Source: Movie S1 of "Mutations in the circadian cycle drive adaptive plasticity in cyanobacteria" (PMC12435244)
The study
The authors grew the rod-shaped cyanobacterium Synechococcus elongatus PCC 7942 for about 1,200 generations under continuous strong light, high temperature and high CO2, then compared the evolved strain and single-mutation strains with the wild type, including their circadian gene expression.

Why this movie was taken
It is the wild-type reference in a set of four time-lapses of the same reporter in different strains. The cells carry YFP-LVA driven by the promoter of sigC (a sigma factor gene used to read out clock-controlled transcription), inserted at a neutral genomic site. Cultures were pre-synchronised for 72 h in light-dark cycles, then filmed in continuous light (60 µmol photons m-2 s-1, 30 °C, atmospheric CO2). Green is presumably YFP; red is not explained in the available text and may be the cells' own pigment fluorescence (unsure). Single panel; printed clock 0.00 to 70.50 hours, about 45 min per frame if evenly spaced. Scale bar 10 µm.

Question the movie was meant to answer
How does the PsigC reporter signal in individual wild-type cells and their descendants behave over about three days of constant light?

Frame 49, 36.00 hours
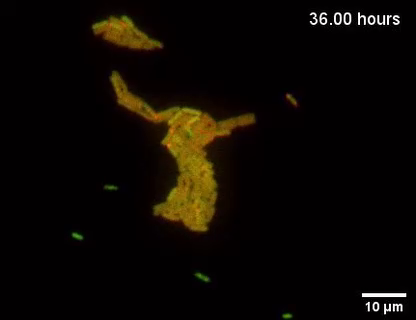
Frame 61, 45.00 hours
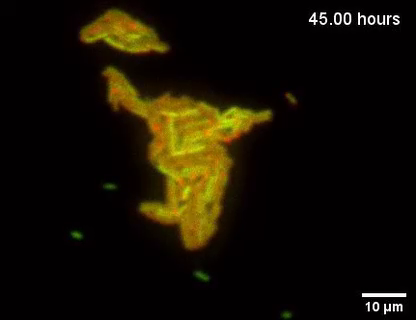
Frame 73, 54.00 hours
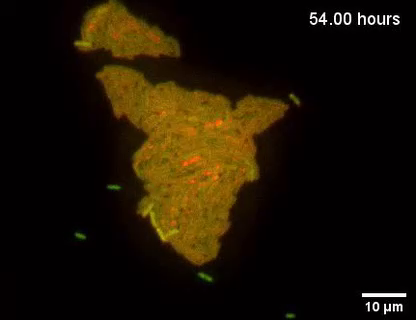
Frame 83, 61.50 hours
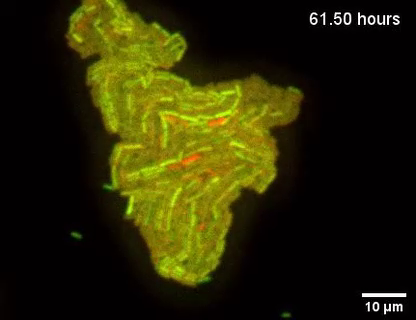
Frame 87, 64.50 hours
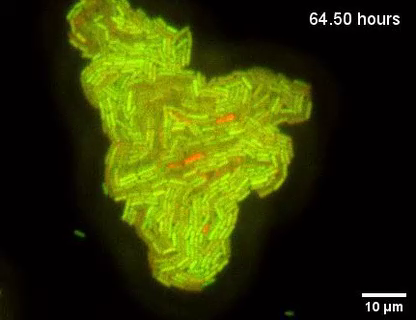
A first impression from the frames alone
One chain makes an extra PsigC pulse about half a cycle out of step. Seen: the swung-out group at this margin is bright at about 38-42 h and dim by 45-46 h. A chain at about the same margin brightens from about 51 h, stands out at 54-57.75 h while almost all neighbours are in trough, and then mostly fades as the colony rises; some cells near there are still bright at 60-62 h. Inference: if these are the same cells, they pulsed twice about 15 h apart. That argues against a simply very late second peak and favours an extra pulse, a large phase advance, or loss of clock gating in one branch. Known: sigC belongs to a network that gives two peaks per cycle for another promoter, psbAI, whereas PsigC itself is expected to peak once per cycle. An extra PsigC pulse confined to one branch would be notable. I cannot establish identity across the blurred 46-53 h interval.

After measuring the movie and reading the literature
One row of bacteria lights up off-beat
In a wild-type cyanobacterial colony that brightens about once a day, one short chain of cells lit up when nearly all others were dark, and it lies where a row of cells had stayed dim through the previous daily peak, although blur prevents proof that they are the same cells.

Cyanobacterial clocks are precise: in constant light, relatives keep nearly the same time for days. In this wild-type colony the PsigC reporter rises roughly together near 16, 41 and 65 h. The first reader saw one chain bright between the second and third peaks and proposed an extra pulse.

The decisive test, following cells through the blurred 46-53 h, did not succeed. Optical flow carried most dim-row points to the chain, but it also carried points from bright rows there; backward, it was split for the two margin rods and placed the tip rod with the bright rows. Deconvolution helped only to about 47 h. Everything about lineage below is therefore inference.

What is seen is one chain in one colony. Its green begins to rise near 51 h, stays about 1.4-1.6 times the colony median from 54 to 57.75 h, and falls below the median by 60 h as the colony brightens. The rise precedes the focus correction and the fall is in sharp frames. At 54 h no other bright object in the colony is nearly as large. Other chains follow from 56-57 h, so it leads the next cells by only a few hours, which weakens its isolation.

Also seen: the arm that swings out at 38-45 h is not uniformly bright. Its outermost row is among the dimmest of all margin cells at the second peak, with at most a weak rise (62 to 92, against 56 to 157 at the arm tip). The chain later occupies the same stretch of margin, with its inner end in the old notch. The likeliest history is that most of the chain descends from that dim row: a pulse with everyone at about 16 h, little or none at 41 h, then one at about 55 h. That is a single displaced pulse rather than an extra one. The tip rod may be an exception and could have pulsed twice.

Cause is untested. One reporter cannot separate a slipped Kai clock from mistimed output, and the descendants were lost after about 63 h. ParoK, the only other clearly rhythmic movie, has no such object in its trough.

None of about ten wild-type cells plotted in Fig. 4A and SI Fig. S8 peaks at 50-56 h. The nearest paper, using the same reporter, finds one peak per cycle; others put wild-type timing error near 5-7%. One uncertain branch is an outlier worth checking in the raw stack, not a phenomenon.

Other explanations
(1) Extra pulse about 15 h after a normal one (first reader): about 20% for the whole chain, and a live possibility for the tip rod, 1 of 4 pieces, which flow traces to rows bright at 41 h (0% of its points nearer the dim row). Against it for the rest: the outermost row at 38-47 h was dim.
(2) Early edge of the third peak: about 12% as a sufficient account. Other chains brighten from 56-57 h and are strong at 58-60 h, and small brighter patches exist at 54 h. It does not explain a weak second peak, but that matters only if identity holds.
(3) Focus, gain or layering artefact: under 3%. The rise starts before the focus jump and the fall is in sharp frames while the colony rises.
(4) Stressed or slow cells with altered reporter handling: not excluded; it could underlie the leading account. The row's length went from about 27 to 53 px in 16 h (by eye, and assuming identity) against 2.3-fold colony area, so no gross arrest.
(5) Separate founder or contaminant: unlikely, as the arm traces to one founder that pulsed at about 16 h.

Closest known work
Nearest, opened in part: PMC5199125 (Martins 2016). Same PsigC-YFP-LVA reporter, 664 cells from nine movies, one peak per cycle, 24 h apart; cell-to-cell desynchronisation is described for psbAI. Left as new: a whole branch bright in the trough.
PMC6070526 (Chew 2018, passages read): wild-type timing error under 5% per cycle; strong drift between cells only at low Kai copy number. Same kind of event, in an engineered strain.
PMC12000584 (Eremina 2025, passages read): wild-type period spread 0.6-0.7 h, timing error 5-7%; noisy oscillators in KaiC mutants. A shift of about 14 h would be far outside the wild-type range.
PMC6275512 (clock and cell size): seen in search results, not opened.
Searches in checks gave no report of a wild-type half-cycle branch.

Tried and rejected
Optical flow through the blur: run, equivocal, and partly against my reading for the tip rod; it does not resolve rows 4-5 px wide whose brightness changes. Deconvolution: sharpens the dim row to about 47 h, not beyond. Green/red ratio maps: their outer rim is dominated by a red halo, so not used for identity. Margin kymograph after about 61 h: the tip anchor jumps to another cell. Following descendants to 70.5 h: two bright rods near the chain's last position cannot be assigned. A 5-MAD detector missed the visible chain at 54 h and was replaced by 1.3x median. Edge dimming as the cause of the dim row: rejected, since other margin stretches at equal depth reached about 140.

